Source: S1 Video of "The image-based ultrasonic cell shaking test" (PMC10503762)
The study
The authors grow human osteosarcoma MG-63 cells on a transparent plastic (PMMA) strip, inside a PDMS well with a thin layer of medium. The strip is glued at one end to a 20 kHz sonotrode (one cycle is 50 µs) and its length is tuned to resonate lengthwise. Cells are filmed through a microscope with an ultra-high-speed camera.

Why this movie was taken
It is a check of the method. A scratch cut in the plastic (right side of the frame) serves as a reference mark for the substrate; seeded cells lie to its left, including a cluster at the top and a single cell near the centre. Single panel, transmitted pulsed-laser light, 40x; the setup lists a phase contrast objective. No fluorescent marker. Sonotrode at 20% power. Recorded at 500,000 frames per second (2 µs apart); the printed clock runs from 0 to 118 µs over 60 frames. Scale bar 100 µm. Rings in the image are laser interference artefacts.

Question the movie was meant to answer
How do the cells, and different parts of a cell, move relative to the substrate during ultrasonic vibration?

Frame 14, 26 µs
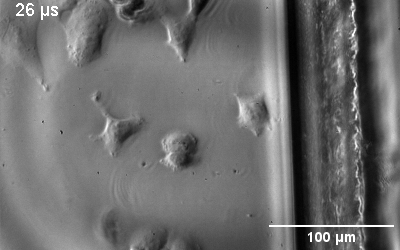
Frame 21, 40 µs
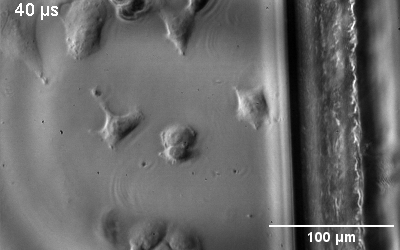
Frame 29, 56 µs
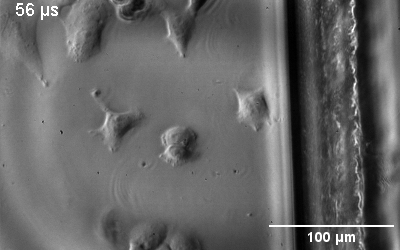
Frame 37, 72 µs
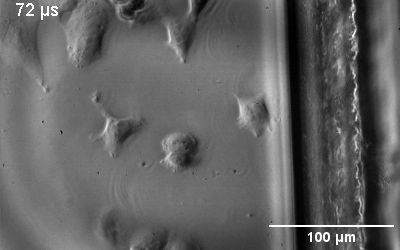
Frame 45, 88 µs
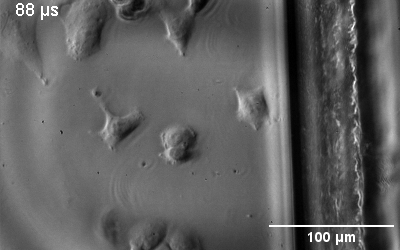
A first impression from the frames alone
An unanchored cell margin bends and recovers like a loaded string within each 50 µs cycle. Seen: the margin is nearly flat at 16 and about 64-66 µs and deeply arched at 40 and 88 µs, while the lower tip follows the scratch. From the notes, it turns about 7.5 µs late and swings about 3 µm either way relative to the plastic. Known: concave free edges between adhesions are held by cortical and actin tension. Inference: the drive may add and remove load on a pre-tensioned edge, making it a microsecond probe of cortex mechanics. The 7.5 µs lag is about 54 degrees of phase. With a roughly 3.6 µm substrate amplitude, a first-order overdamped element with that phase would give close to the measured relative swing and a relaxation time near 11 µs. That model is a guess fitted to one cell.

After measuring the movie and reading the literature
Cell edge bends because the shaken body lags
When the plastic under a cell is shaken 20,000 times a second, one edge of a star-shaped cell arches and flattens every cycle, but in the two cells measured the edge moves with the lagging cell body rather than on its own like a separate taut string.

In this movie the plastic under living bone-cancer cells is shaken along one axis at 20 kHz. The first reader saw the upper free edge of a star-shaped cell flatten and arch every cycle and proposed a pre-tensioned string relaxing in about 11 µs.

No drug, second frequency, fixed cell or membrane label exists here, so the cause remains untested; what follows is measured motion plus inference.

The sight is real. With frames registered to the scratch, the edge is flat near 16 and 64 µs and arched near 40 and 88-96 µs, repeating over two cycles. Its middle swings 3.0-3.2 µm against the plastic by three methods, about 8 µs late, while the three anchors around it move 0.3-0.8 µm. The left foot, however, moves 1.6 µm.

The string reading is not supported. The body swings 3.01 µm, the opposite edge 3.03 µm, and edge minus body is 0.27 µm. In a star cell of S4 the difference is 0.20 µm. So 2 of 2 measured margins move with their bodies. The first-order model also fails in this cell: gain should be 0.59 at the measured lag but is 0.745, repeated as 0.61 against 0.75. Synthetic controls recovered truth at two of three points. The reader's own refutation condition is met.

Inertia, of cell or liquid, probably contributes. Massless springs and dashpots against still liquid would keep one ratio, Re(1/H), at or above 1. Of 9 attached cells or clumps swinging at least half as far as the plastic, 8 have medians below 1 and one has 1.03, though several are close to 1. Weakly moving cells fall on both sides.

Evidence against a simple rocking mode: uniform phase is tight only in this cell; in the other S1, S4 and S7 cells mapped it spreads by 5-27° and lag grows with amplitude, as in a viscous layer. A rounded S5 cell barely follows the plastic. In S8 none of four cells swung strongly, although the paper says S8 agrees.

The source paper already plots this body lag in Fig 18 and suggests inertia. Figs 9, 10, 16, 17 and 19 and the reviewer response add no edge analysis. The nearest mechanical models are a simulated vibrated cell and a cell on a resonator. What is left as new is small: edges that move with their bodies in two cells, and a gain-phase test pointing to inertia in most strongly swinging cells.

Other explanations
1. Separately loaded, pre-tensioned edge with about 11 µs overdamped relaxation (first reader): about 5%. For: concave free edges are known tension arcs (PMC8391736); its relative swing is near that measured. Against: 2 of 2 margins move with the body, differing by 0.20-0.27 µm; first-order gain fails. Tension as one contributor to body stiffness is untested.
2. Viscous shear layer through a lifted cell and liquid, which includes liquid inertia: about 35% as the main description, and it can coexist with body swing. For: a water layer at 20 kHz is about 4 µm (standard formula); the S5 rounded cell follows only 0.19 of the plastic; lag grows with relative amplitude in the compact, S7 and S4 cells (correlations -0.48 to -0.91). Against in S1 star: points follow one straight line, not its curve, and phase varies by only 1.6-1.9°.
3. Moving refraction edge, focus or strip bending as main cause: about 5%. Against: interior texture moves equally, tips follow the plastic, and the right-hand S1 cell moves little (0.50 µm). Not excluded without a membrane label.
4. Bias from fixed rings and dust: under 5% for the S1 star margin, but real elsewhere: S4 spread cells and the S7 lower-right cell locked on it and were dropped.

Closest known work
Nearest: PMC10503762 (source, opened). Same cell, lag and swing, with inertia proposed; what is left is the edge-moves-with-body measurement (2 of 2) and the gain-phase test.
PMC3948700 (opened): finite-element model in which acceleration moves the nucleus relative to the cell base; same inertial idea, but 30-100 Hz, elastic, simulated.
PMC6481704 (opened): adherent cell on a resonator (about 32 kHz) as mass plus Kelvin-Voigt element; same model class, nanometre height motion, no edge imaging.
PMC8391736 (opened): static concave actin arcs from line and surface tension; no microsecond drive.
PMC10565720 (opened): MG-63 strain beside microbubbles at 5 million frames per second; different loading.
PMC13021876 (abstract opening only): ultrasonic blade forces, not cells.

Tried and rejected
Whole-patch phase correlation in the camera frame locked onto fixed dust and rings for some cells; scratch-registered tracking replaced it. First-order, Stokes and free-top viscous curves do not follow the S1 star points. 
The S5 reference in a check was a cell clump (3.19 µm, wide spread); with debris as reference (3.35 µm) S5 attached cells changed from 1.05-1.11 to 0.93-1.07 in Re(1/H), so the a check values for S5 are withdrawn. 
A general single-mode claim was dropped: phase spread is 19.9° in S1 compact, 26.8° in the S7 clump, 14.4° in S4 lower star. 
S8 does not show the strong lag the paper reports: 2 of 4 cells had no patch moving above a quarter of the plastic amplitude, and the bright cell gave Re(1/H) 1.25; my boxes may miss the cells the authors used. 
S4 spread cells and S7 lower-right cell are dust locks (gain 0.03 and 0.23), excluded. One of four S4 margin patches failed quality, one S4 margin column failed (residual 1.11 px units times scale as printed). 
Searches found no paper reporting the edge bending.

